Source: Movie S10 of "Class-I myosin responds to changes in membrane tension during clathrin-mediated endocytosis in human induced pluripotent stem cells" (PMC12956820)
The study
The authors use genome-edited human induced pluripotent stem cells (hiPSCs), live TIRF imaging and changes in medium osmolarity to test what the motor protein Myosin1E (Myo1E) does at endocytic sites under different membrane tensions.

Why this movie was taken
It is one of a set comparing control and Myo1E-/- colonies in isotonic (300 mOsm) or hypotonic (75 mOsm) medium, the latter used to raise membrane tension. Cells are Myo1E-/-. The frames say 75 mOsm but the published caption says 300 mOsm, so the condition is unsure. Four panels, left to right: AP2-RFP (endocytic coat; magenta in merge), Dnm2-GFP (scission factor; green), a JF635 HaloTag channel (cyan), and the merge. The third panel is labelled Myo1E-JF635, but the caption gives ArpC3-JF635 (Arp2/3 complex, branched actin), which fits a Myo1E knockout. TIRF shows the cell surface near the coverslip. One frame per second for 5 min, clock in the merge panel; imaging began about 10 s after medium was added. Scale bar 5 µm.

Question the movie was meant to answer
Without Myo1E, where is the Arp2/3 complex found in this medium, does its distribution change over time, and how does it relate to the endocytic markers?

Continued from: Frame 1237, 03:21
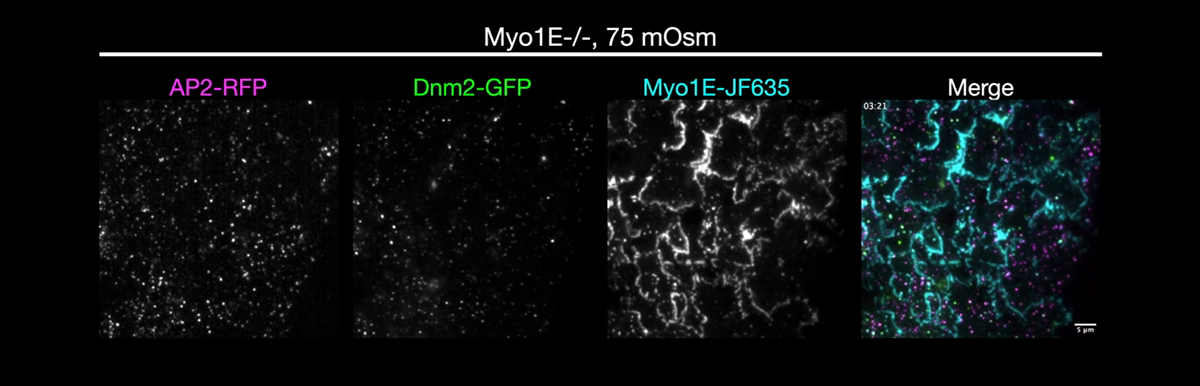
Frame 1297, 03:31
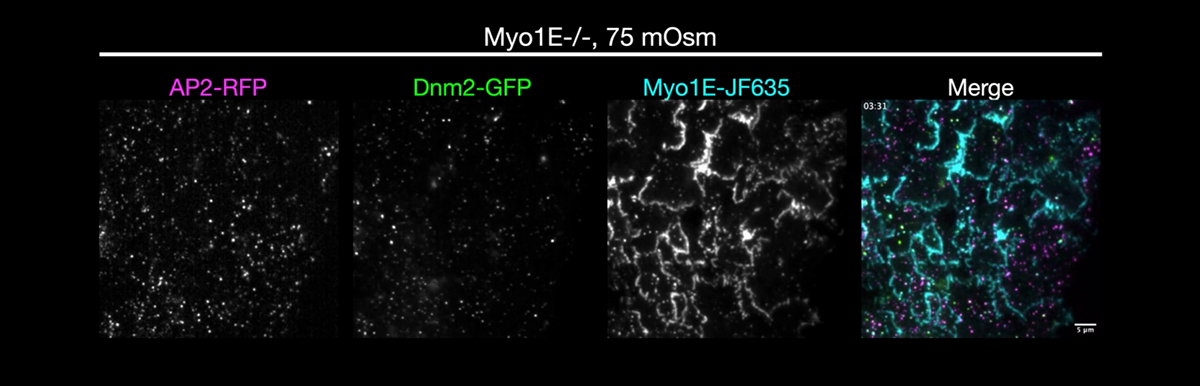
The branched-actin network again stays in near balance, and the main change is fine remodelling at the base of the broad patch. The small Arp2/3 loop there, nearly closed at 03:21, gradually loses its clear interior and by 03:31 looks more like a compact, lobed edge. The loop may have folded in or filled with new branched actin, probably as part of a small ruffle, though at this size a slight shift of membrane within the TIRF range could look the same. The main ribbons keep their layout, and the angular enclosure keeps its rim and prominent inner Arp2/3 spot, so small assemblies are not all short-lived. The rounded enclosure's rim does not re-form and stays a scatter of beads.

Dynamin-2 remains as a faint smudge below the patch, so its unloading there is incomplete and slow, unlike a scission burst. Several compact dynamin-2 spots and most bright AP2 puncta also last through these 10 s. Arp2/3 still shows no general shift toward coats.

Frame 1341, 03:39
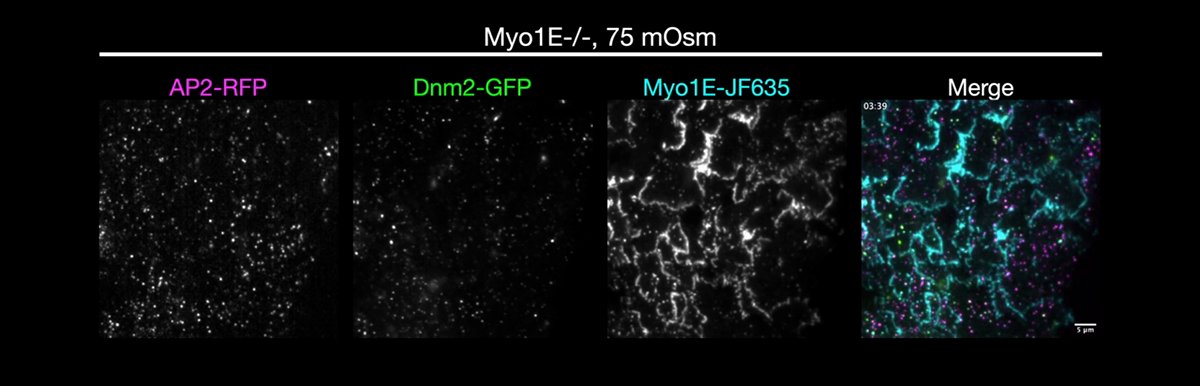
The branched-actin network stays in near balance over these eight seconds, with visible remodelling confined mainly to the base of the broad patch. On one flank of that base, Arp2/3 becomes clearer as two short, nearly parallel strands by about 03:35, and they remain through 03:39. The earlier small loop therefore probably did not simply fill in; part of this margin may be a narrow fold whose two sides are edged by branched actin, although a slight height change within the TIRF range could also separate them.

The main ribbons, the compact knot and the angular enclosure with its single inner Arp2/3 spot all persist, so local reshaping does not spread through the network. Dynamin-2 still forms a faint smudge below the patch, with no abrupt loss, and several compact dynamin-2 spots and most bright AP2 puncta also last. Arp2/3 shows no general shift to coats.

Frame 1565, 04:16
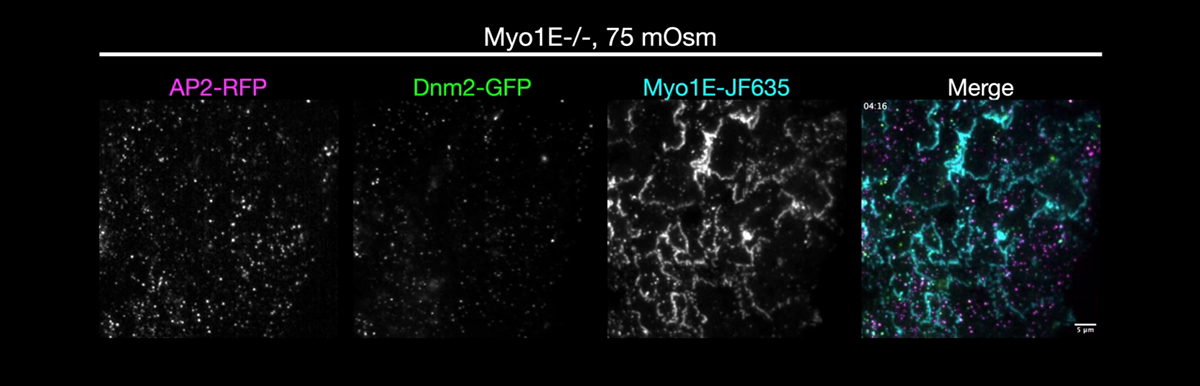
Branched actin is being reorganised within existing structures rather than moved to new ones. The compact Arp2/3 knot, which at 03:39 has a star-like body with short projections, becomes rounder and denser, mostly by about 04:03, while its outer side arm stays faint. Arp2/3 networks are probably gathering as a small ruffle or protrusion draws in, although membrane settling closer to the coverslip could also strengthen the knot.

In the broad patch, the shaft becomes clearer as a bright, scalloped strand beside a fainter, straighter one, and the parallel strands at its base persist. This supports the earlier guess of a fold or a narrow cell overlap edged by branched actin on both sides. The angular enclosure keeps its rim and inner spot, so that small assembly has lasted throughout.

Endocytosis is rare but not abolished. At about 04:03 one coat among the ribbons loses its AP2 within some three seconds together with its remaining dynamin-2 and with no Arp2/3 punctum. Near the remains of the rounded enclosure another loses both markers more slowly, over about 15 s from 03:43, while Arp2/3 stays. Almost all other AP2 puncta persist, and Arp2/3 shows no general shift to coats.

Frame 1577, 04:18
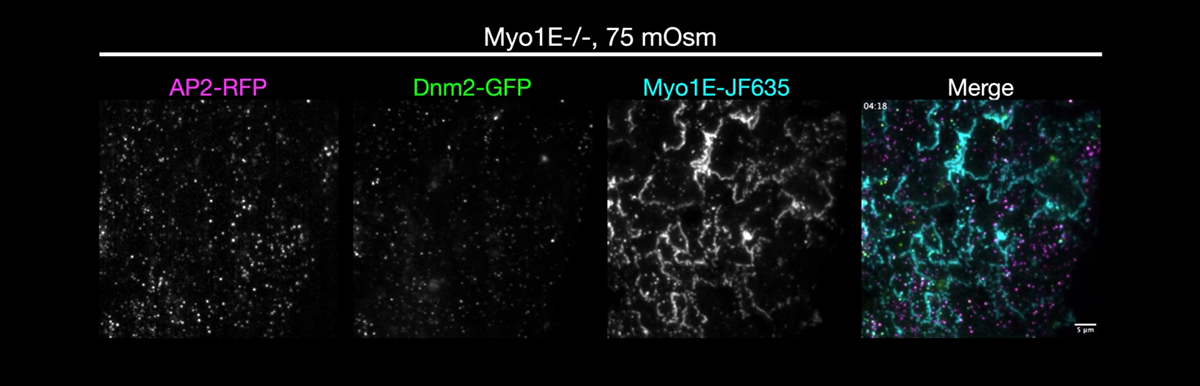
The branched-actin network does not visibly rearrange over these two seconds. The compact Arp2/3 knot stays round and dense, so its earlier gathering was not a brief flicker. The paired strands of the broad patch and the angular enclosure with its single inner spot are also unchanged.

Between that enclosure and the knot, Arp2/3 forms rows of separate beads rather than smooth ribbons, and most beads keep their order and spacing. Nucleation there is probably concentrated at discrete, fairly stable foci along a cell margin or fold. Rows of endocytic sites are an alternative, but AP2 and dynamin-2 show no matching lines, which makes that less likely for most beads.

Dynamin-2 remains a faint haze below the patch, and several compact dynamin-2 spots and most bright AP2 puncta persist. Two seconds is too short to judge whether those sites are delayed, and Arp2/3 shows no net shift toward coats.

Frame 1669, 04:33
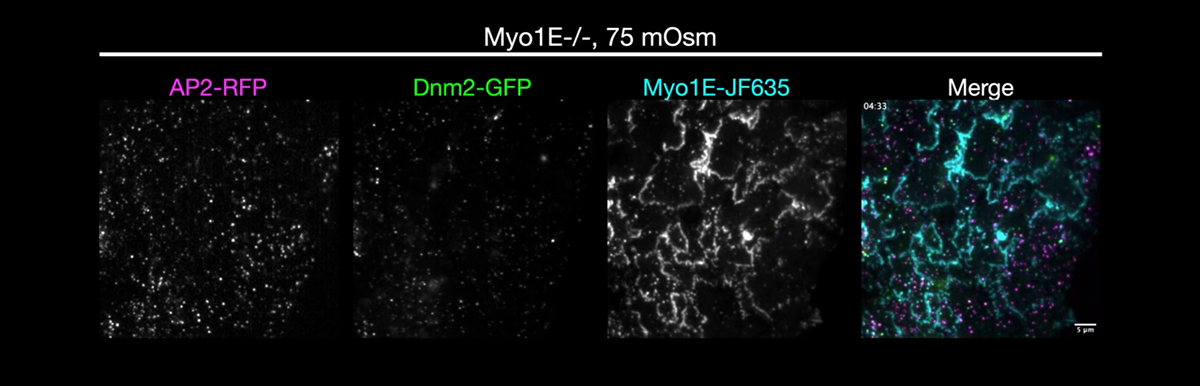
The branched-actin network keeps its layout over these 15 s, with only slow, local remodelling at the base of the broad patch. The two short Arp2/3 strands on one flank of that base seem to join at their outer ends by about 04:26, enclosing a narrow loop that is still there at 04:33. This fits the earlier idea of a small fold edged by branched actin, and a similar loop formed and closed up there about a minute ago, so this margin probably opens and folds repeatedly. A small height change within the TIRF range could also reveal the loop.

The compact Arp2/3 knot stays dense, and the beaded rows and the angular enclosure with its inner spot persist, so these foci outlast many seconds of possible subunit exchange.

Dynamin-2 remains as a haze below the patch and as several compact spots, and most bright AP2 puncta last. Arp2/3 still shows no general shift to coats, though brief recruitment at single pits would need tracking.

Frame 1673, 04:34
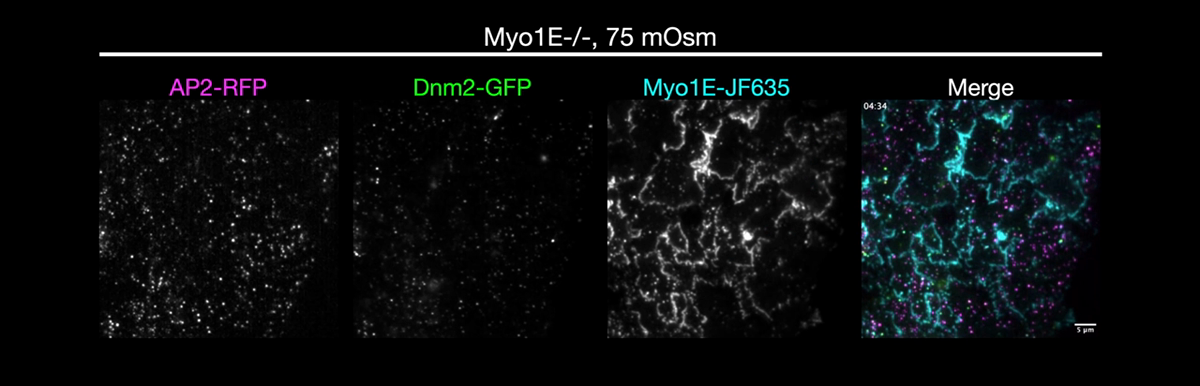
The branched-actin network does not visibly rearrange in this second. Arp2/3 keeps the narrow loop at the base of the broad patch, the dense knot with its thin projections, the beaded rows and the single spot inside the angular enclosure. The loop's joined strands are therefore not a one-frame fluctuation, and any filament turnover is balanced or too slow to move these outlines.

Just above the angular enclosure, a rounded area darker than the surrounding cytoplasm holds almost no Arp2/3 puncta in either frame. It has been there since the start but has roughly doubled since about 01:02, from some 8 to 18 µm². The basal membrane there is probably lifting beyond the TIRF range, or a swollen, vacuole-like space excludes cytosolic Arp2/3. Growth of this kind fits a swelling cell. So does the loss by now of some 85% of the diffuse dynamin-2 signal, which a hypotonic companion colony shares and isotonic ones do not. The 75 mOsm label is therefore more likely to be right.

AP2 and dynamin-2 spots largely persist, with no resolvable scission, and Arp2/3 stays mainly in ribbons rather than at coats.

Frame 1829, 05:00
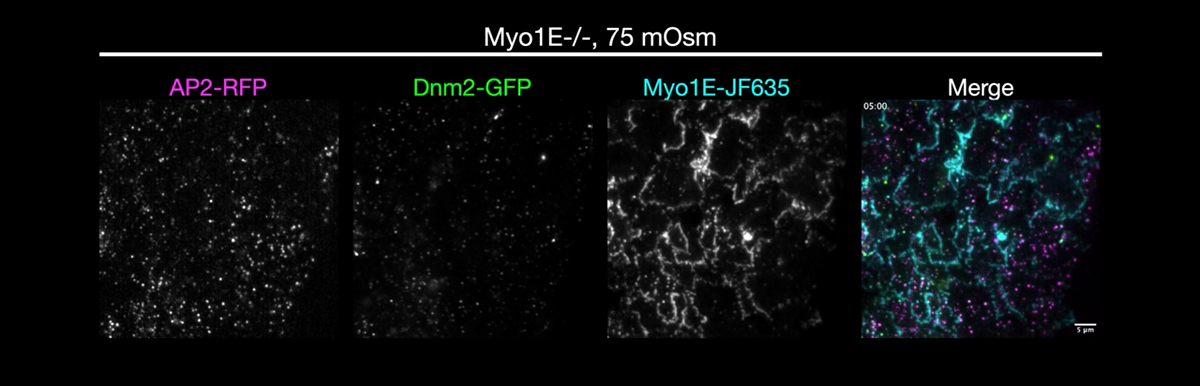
Dynamin-2 reloads one long-lived site while the branched-actin network keeps its layout to the end of the recording. The spot below the former rounded enclosure, near a faint, curved group of Arp2/3 puncta, had become dim and blurred; it sharpens and brightens by more than half, mostly after about 04:43, and is still bright at 05:00. AP2 is not comparably strong there. Dynamin-2 has occupied this place for the whole movie, so a fold or compartment that repeatedly gains and loses dynamin-2 is more likely than one late pit. At the opposite side of the field, a dynamin-2 spot that had built up from about 04:10 loses more than half its signal within about 10 s after 04:48, with little AP2, which could be a cut or a movement out of the TIRF range.

Arp2/3 keeps the looped base of the broad patch, the beaded rows and the angular enclosure. The compact knot persists, perhaps slightly smaller and dimmer. The dark, Arp2/3-poor area also lasts.

Almost no bright AP2 coats come or go in this last stretch. Over five minutes without Myo1E, Arp2/3 thus remains mainly in slowly remodelling, dimming ribbons, with no general shift to coats, although some single pits did carry it earlier.

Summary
These cells keep two largely separate systems at their basal surface. AP2 coats and dynamin-2 form scattered puncta, while Arp2/3 builds branched actin mainly in micrometre-long ribbons, probably at contacts, overlaps or folds. The main change is that coat turnover nearly stops. Of about 215 bright AP2 sites, some 33 disappear between 00:20 and 01:20, several in complete sequences in which AP2 and dynamin-2 vanish together (about 00:28, 00:56 and 01:18). Only about 7, 4 and 4 disappear in the next three minutes, and few new ones form.

Meanwhile soluble protein thins out: diffuse dynamin-2 falls by about 85% and diffuse Arp2/3 by about 60%, while AP2 coats stay bright. Ribbons dim by about a third along stretches that persist and become more beaded, but keep their routes. The rounded enclosure loses its rim between about 02:14 and 03:21, and a compact knot becomes round and dense by about 04:03. Dynamin-2 without strong AP2 unloads from the angular enclosure (01:30 to 01:50), the knot's arm (by 02:00), a site beside the patch's shaft (about 02:30) and, slowly, the elongated spot below the patch (02:15 to 04:00).

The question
Taking the third channel as ArpC3, Arp2/3 lies mainly in ribbons and patches from 00:00 to 05:00, with smaller puncta between them, and does not move generally to coats. Some pits do carry it: Arp2/3 puncta lie on 38% of sites with both AP2 and dynamin-2 at 00:30, against 23% by chance, falling to 20% against 16% at 04:30. Coats were lost with an Arp2/3 punctum (00:56, 01:18) and without one (01:18, 04:03), so Myo1E is not strictly needed for Arp2/3 at a pit.

The condition is probably 75 mOsm. The frames of the four ArpC3 osmolarity movies name control and knockout in 300 and 75 mOsm once each, as if captions S9 to S11 were interchanged. The hypotonic control also loses about 88% of its diffuse dynamin-2, but isotonic colonies only about 20 to 30%. Ribbons occur in all four, so neither Myo1E loss nor the shock creates them. With one colony per condition, effects of Myo1E on pits cannot be settled.

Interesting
1. Coats freeze after about 80 s. The hypotonic control slows too (24, 13, 7 and 6 losses per minute), whereas isotonic knockout cells keep going (57, 62, 56 and 48, with about 290 sites). High tension opposing budding is the likeliest cause; hypotonic swelling is known to inhibit coat dynamics for some 30 min elsewhere [PMC9532848]. I am fairly sure of the slowing, less of its cause. Tension measurements, cargo uptake and return to isotonic medium would test it.

2. One dynamin-2 site below the rounded enclosure lasts the whole movie and repeatedly strengthens (about 02:10 to 02:30 and again by 05:00) without strong AP2. This is probably a persistent fold or compartment rather than a reused pit. A membrane label, with TIRF and epifluorescence together, would separate these.

3. Arp2/3 leaves before dynamin-2 in the angular enclosure and on the knot's arm (01:05 to 02:00). Actin may hold folds open, with dynamin-2 on the curved membrane left behind. I am unsure, since these are two events. Volumetric membrane imaging and Arp2/3 or dynamin inhibition would help.

